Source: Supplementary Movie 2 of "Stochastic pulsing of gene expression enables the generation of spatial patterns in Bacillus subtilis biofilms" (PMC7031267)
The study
The authors use quantitative microscopy and time-lapse imaging to examine the activity of the general stress response sigma factor σB in individual cells of B. subtilis biofilms, and its relation to sporulation.

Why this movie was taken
To follow σB activity in one cell while a biofilm grows on MSgg agar against the glass bottom of a dish at 30 °C. The strain is ΔrsbRU, lacking the environmental stress pathway, so that repeated laser light does not activate σB through it. Green is PsigB-YFP, a proxy for σB activity; red is PsigA-RFP, a constitutive control. Confocal, 100x objective. Top: merged image, with an ellipse around the tracked cell; the view appears centred on it. Bottom: that cell's red and green fluorescence (AU) against hours from inoculation; the grey bar marks the current frame. One frame per 10 min, clock 13:41 to 50:21 (h:min). Scale bar 5 µm. The green area at the left is not identified in the paper.

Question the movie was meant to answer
How does σB reporter expression in a single cell behave over time in a growing biofilm, compared with the constitutive reporter?

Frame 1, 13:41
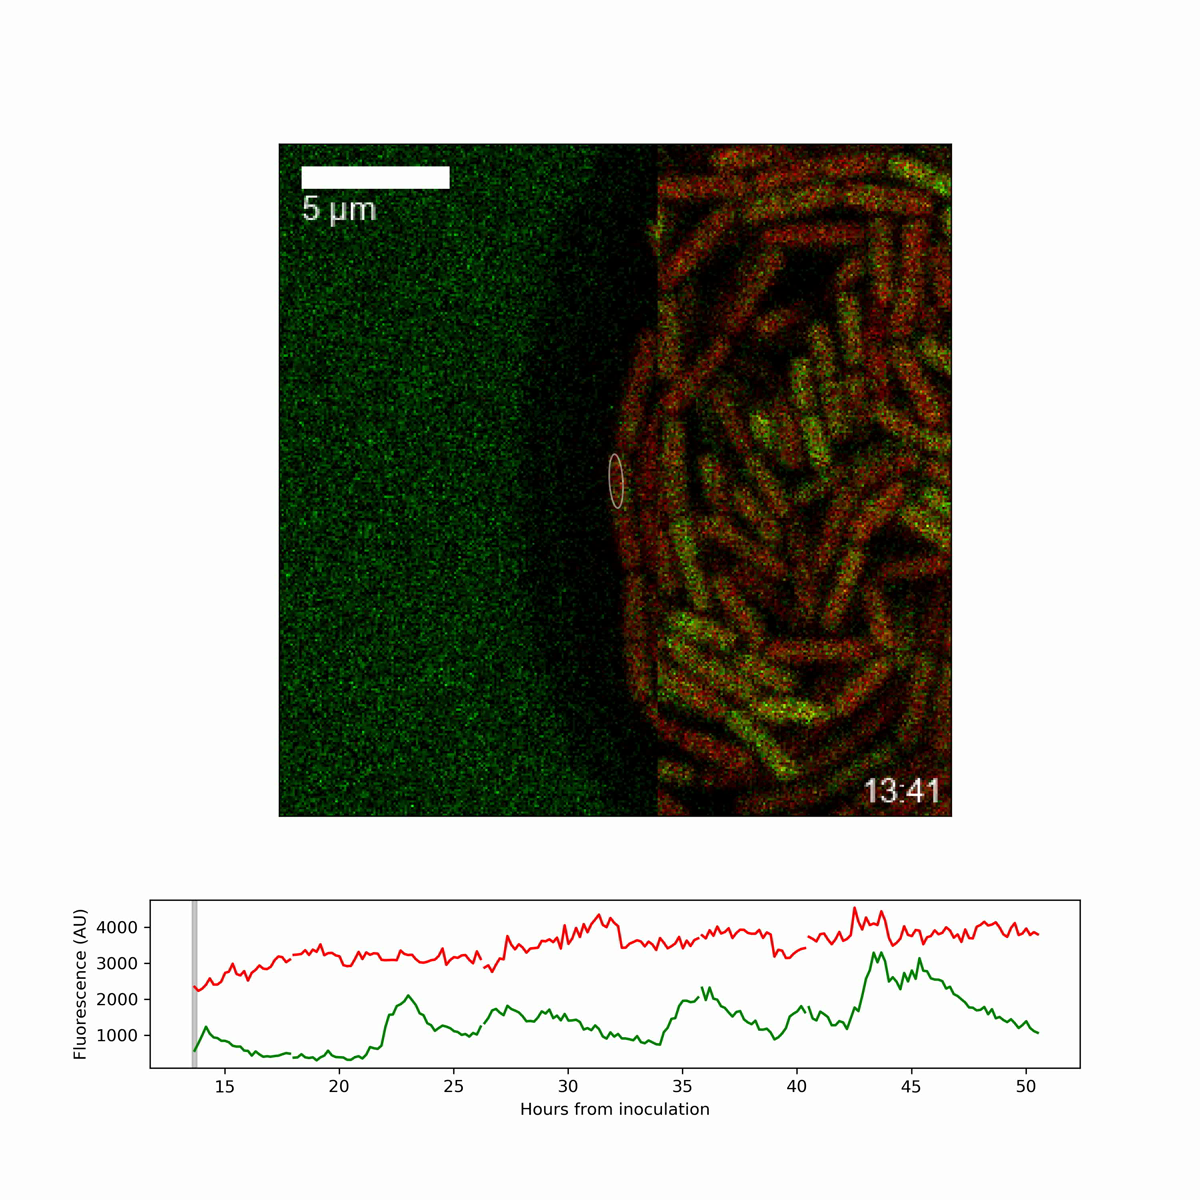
This is a growing *Bacillus subtilis* biofilm: rod-shaped cells packed side by side, competing for nutrients and oxygen as they divide. In each cell, the anti-sigma factor RsbW normally holds σB inactive. Under stress, phosphatases dephosphorylate RsbV, which captures RsbW and frees σB to direct RNA polymerase to general stress genes. σB also activates its own operon, which encodes RsbV and RsbW as well, so an activation can both amplify and shut itself down. Deleting rsbRU removes the environmental branch, leaving the energy-stress phosphatase RsbP, with its partner RsbQ, as the likely main input. The experiment asks whether one cell holds σB activity steady or switches it on and off, with PsigA-RFP reporting general expression.

At 13:41 the population is already heterogeneous: strongly PsigB-YFP-positive cells lie beside RFP-dominated ones, so σB activity differs between cells only micrometres apart. The tracked cell sits in a row of rods lining the outer margin. Its YFP is low, about 600 AU, against RFP near 2,300 AU, so σB has recently been little active there. An image seam beside it makes brightness comparisons with interior cells unreliable. YFP is probably stable, so its level records past promoter activity minus dilution by growth.

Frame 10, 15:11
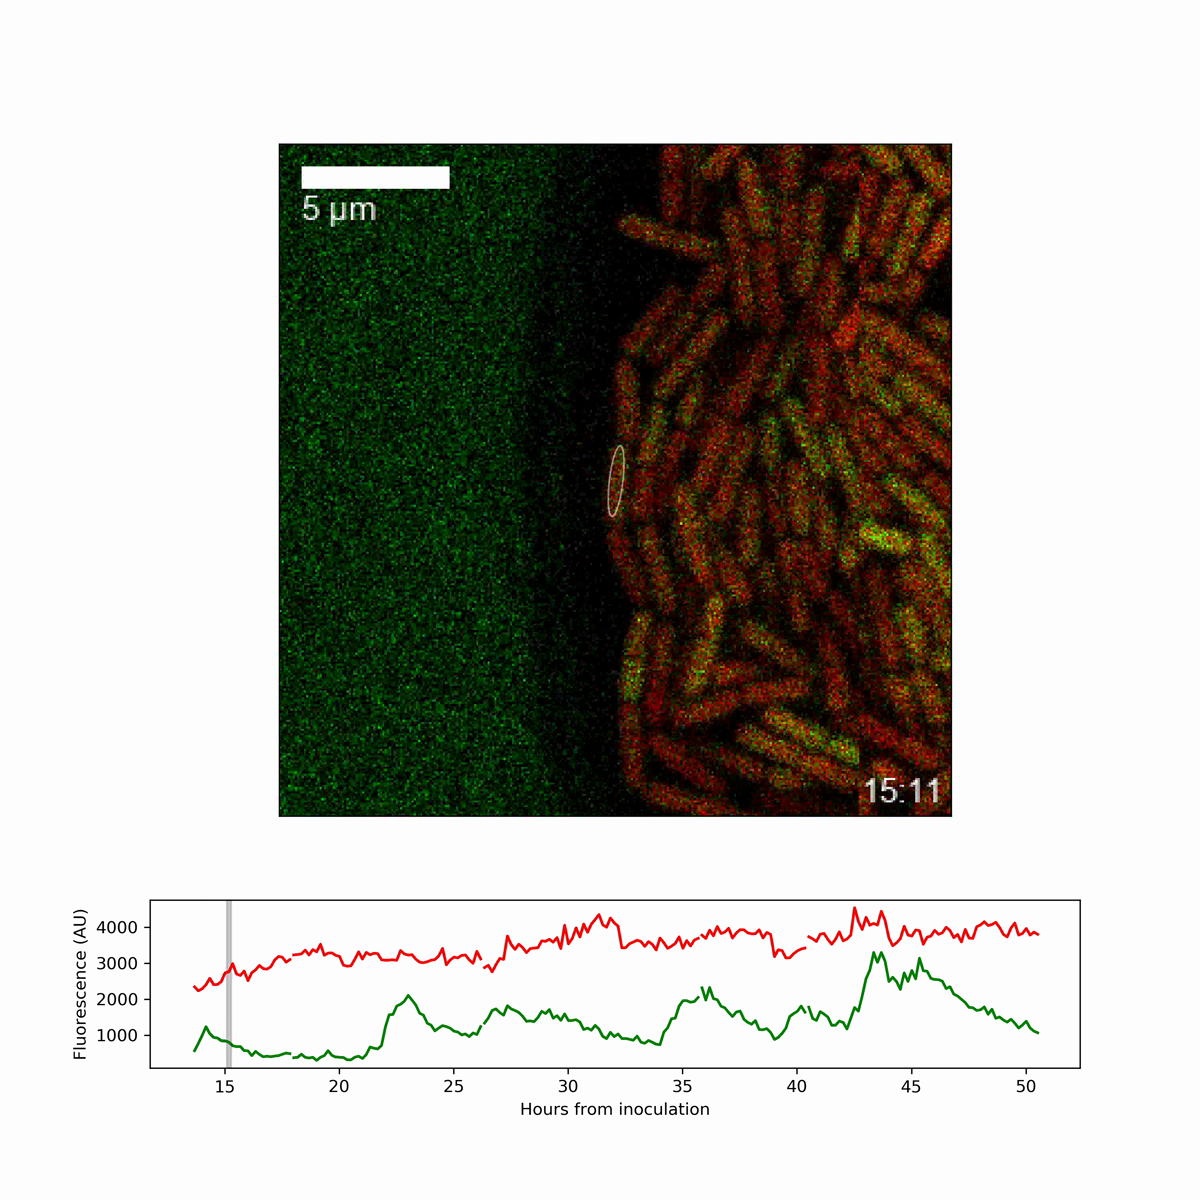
The tracked cell appears to have had a brief burst of σB activity that is already fading. PsigB-YFP about doubles within half an hour, to roughly 1,250 AU, then falls to about 800 AU by 15:11. PsigA-RFP barely changes during the rise and then climbs to about 2,800 AU, so the fall is not a general loss of expression. Some RsbV probably escaped RsbW briefly, and the anti-sigma factor then recaptured σB.

Meanwhile the cell elongates by about a third and the surrounding rods pack more densely, so growth continues. From the YFP peak it lengthens only about a fifth, too little for dilution alone to explain the fall; bleaching, YFP loss or measurement error may contribute. The first reading may also exaggerate the rise, because neighbouring marginal rods look dimmer in that frame too.

A rod a few micrometres along the same margin switches on in the same half-hour: its YFP about doubles between 13:51 and 14:01, then drops by roughly a quarter by 15:11. The near-coincidence leaves room for a shared cue at the edge. Yet the rods between and beside these two stay RFP-dominated, so edge position does not impose one σB state.

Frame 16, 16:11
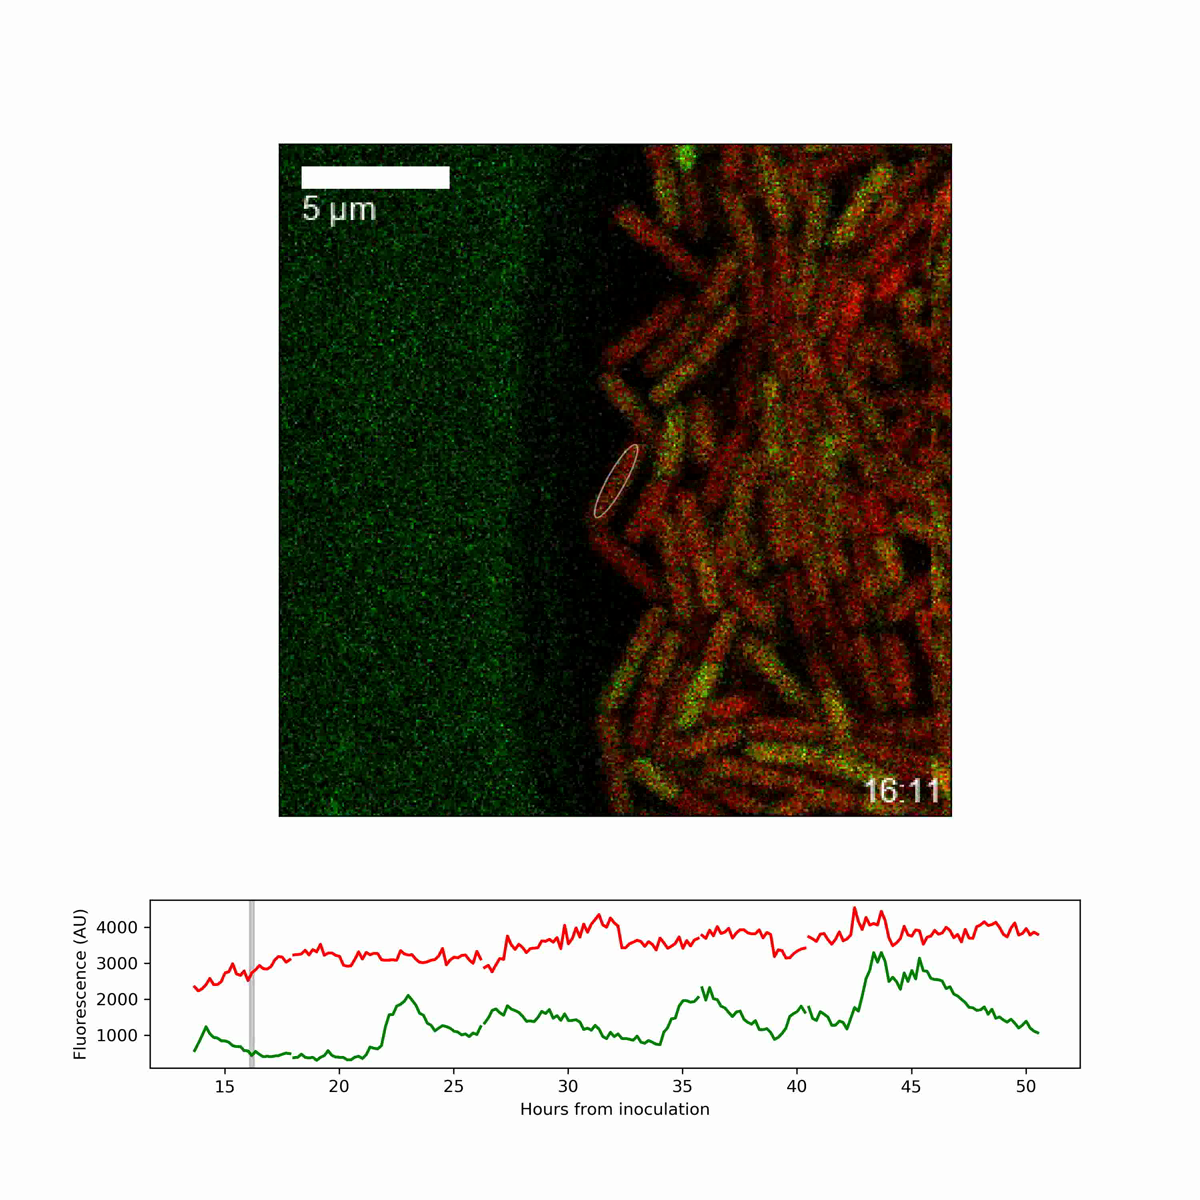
The tracked cell has largely shut its σB-driven expression down, and the burst is decaying toward a low baseline. PsigB-YFP falls smoothly from about 800 to 500 AU while PsigA-RFP, despite some fluctuation, ends near 2,700 AU, so the cell is still expressing its housekeeping reporter. Most σB is presumably held by RsbW again. The cell lengthens by only about 15% without visibly dividing, so dilution still explains only part of the drop.

A rod just inside the margin, a micrometre or two away, grows more YFP-positive over the same hour. That weakens uniform bleaching as the cause, although new synthesis there could hide it, and suggests cell-intrinsic timing rather than a shared local signal.

Meanwhile the marginal row buckles. The tracked cell tilts a little over 20°, mostly by 15:41, and forms an outward-pointing kink with its end-to-end neighbour. Growth in the crowded layer is probably compressing the row, yet this cell's YFP does not rise as it is pushed.

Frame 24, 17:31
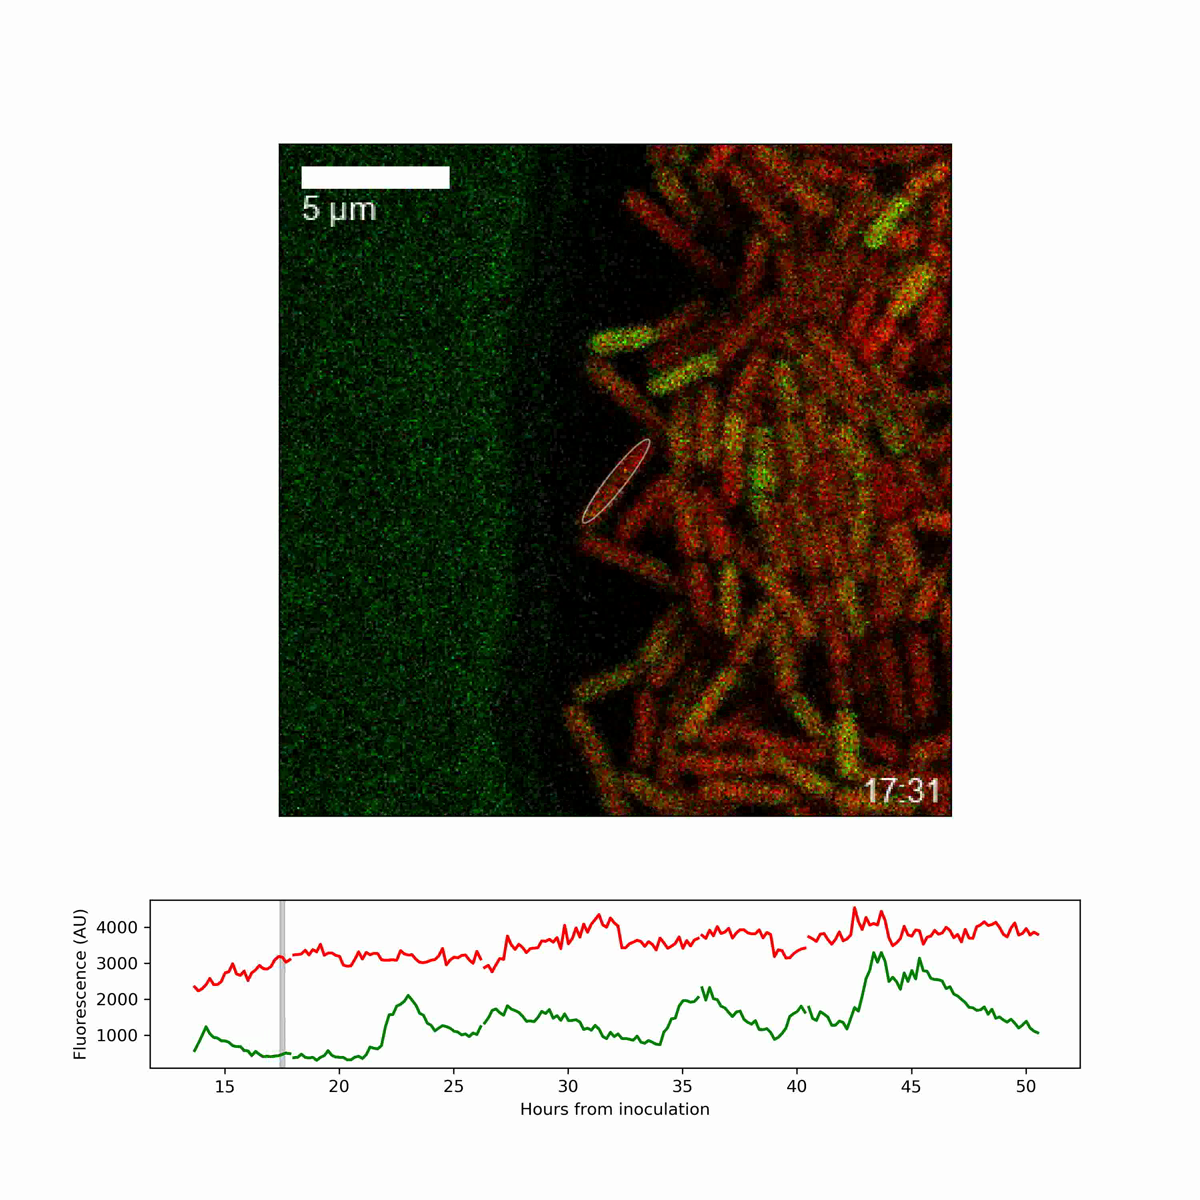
The tracked cell now rests at a low σB baseline while it keeps growing. PsigB-YFP stays near 400 to 500 AU as PsigA-RFP rises from about 2,700 to 3,150 AU and the cell lengthens by roughly a quarter, so its quiet state is not dormancy. Growth should dilute leftover YFP, so this floor is probably weak leakage plus autofluorescence, with RsbW holding most σB.

Neighbours fire meanwhile. Two adjacent rods a few micrometres along the margin become strongly YFP-positive, mostly between 16:41 and 17:01. Each lies end to end with an RFP-dominated rod deeper in the layer, apparently its sister, since each pair occupies the place of one longer rod at 16:11. If so, sisters sharing recent cytoplasm take different σB states, as expected if chance shifts in the RsbV–RsbW balance trigger pulses. The near-simultaneous start of the pair could also reflect a shared local cue.

Other cells pulse on their own schedules. A rod just inside the margin, already bright at 16:11, loses about a third of its YFP by 17:31, while one several micrometres deeper brightens steeply until about 16:41 and is dimming by 17:31.

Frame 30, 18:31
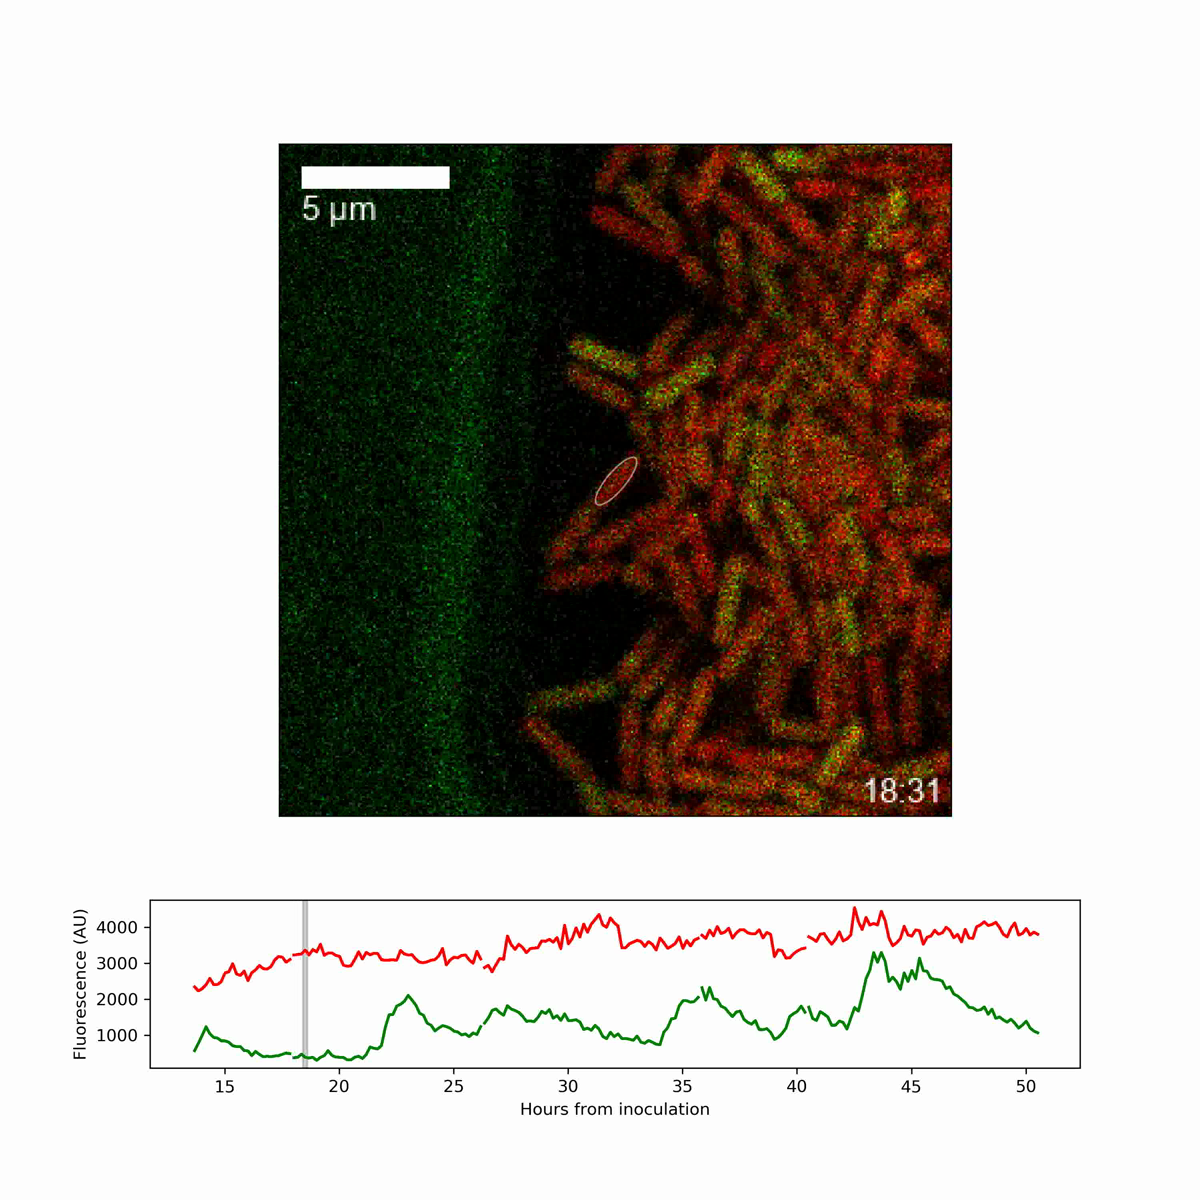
The tracked cell divides while σB stays off, so completing division does not by itself trigger a pulse here. It lengthens to nearly 4 µm by 17:51. At 18:01 two rods of about 2 µm lie end to end in its place, and one daughter is tracked from then on; the break in both traces marks the switch. Septation shares out YFP molecules without changing their concentration, so the small step from about 500 to 400 AU is probably measurement or slight unequal partitioning. PsigA-RFP stays near 3,200–3,300 AU, so the newborn inherits an active expression state. Both daughters remain RFP-dominated, unlike the mixed sister pairs seen earlier, so division need not separate σB states.

The daughter shows no clear elongation by 18:31. Along the margin, the two rods that fired together stay YFP-positive but dim. A bright interior rod also fades by 18:21, which fits a pulse ending, though interior cells overlap increasingly, so it may also have left the focal plane.

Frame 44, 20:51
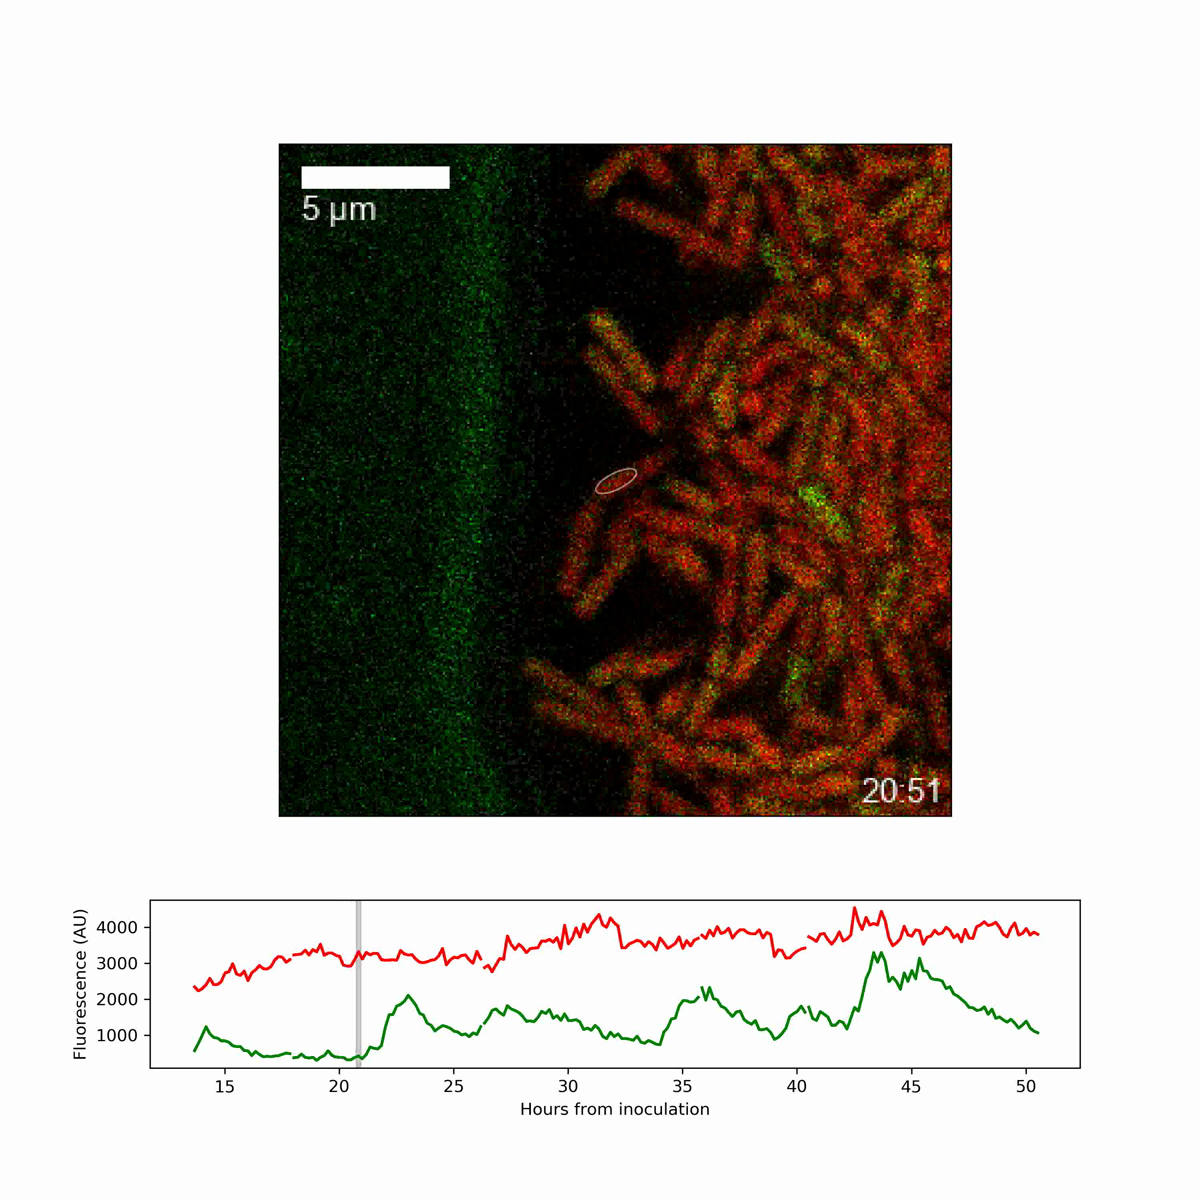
The tracked lineage stays in its low-σB state while growth slows and the cell probably divides again, now at a smaller size. It lengthens only about a quarter in two hours, to roughly 2.5 µm at 20:31. By 20:51 the tracked rod is about 1.5 µm long, with a short, fainter RFP-dominated rod touching its inner end. The trace has no break here and the inner end is partly out of the focal plane, so septation is inferred. Division at 2.5 rather than 4 µm would fit poorer nutrition, since *B. subtilis* divides at a smaller size in nutrient-poor medium [PMC5889556]. PsigB-YFP nonetheless stays near 300–550 AU, with only a small transient bump, and PsigA-RFP near 3,000–3,500 AU, so slower growth has not yet visibly freed σB from RsbW.

Other cells keep pulsing out of step. One interior rod brightens from about 18:51 and remains strongly YFP-positive, while another a few micrometres away peaks around 19:20–20:00 and then fades. The marginal pair that fired together also separates: one rod dims sooner, suggesting that each cell sets its own pulse duration.

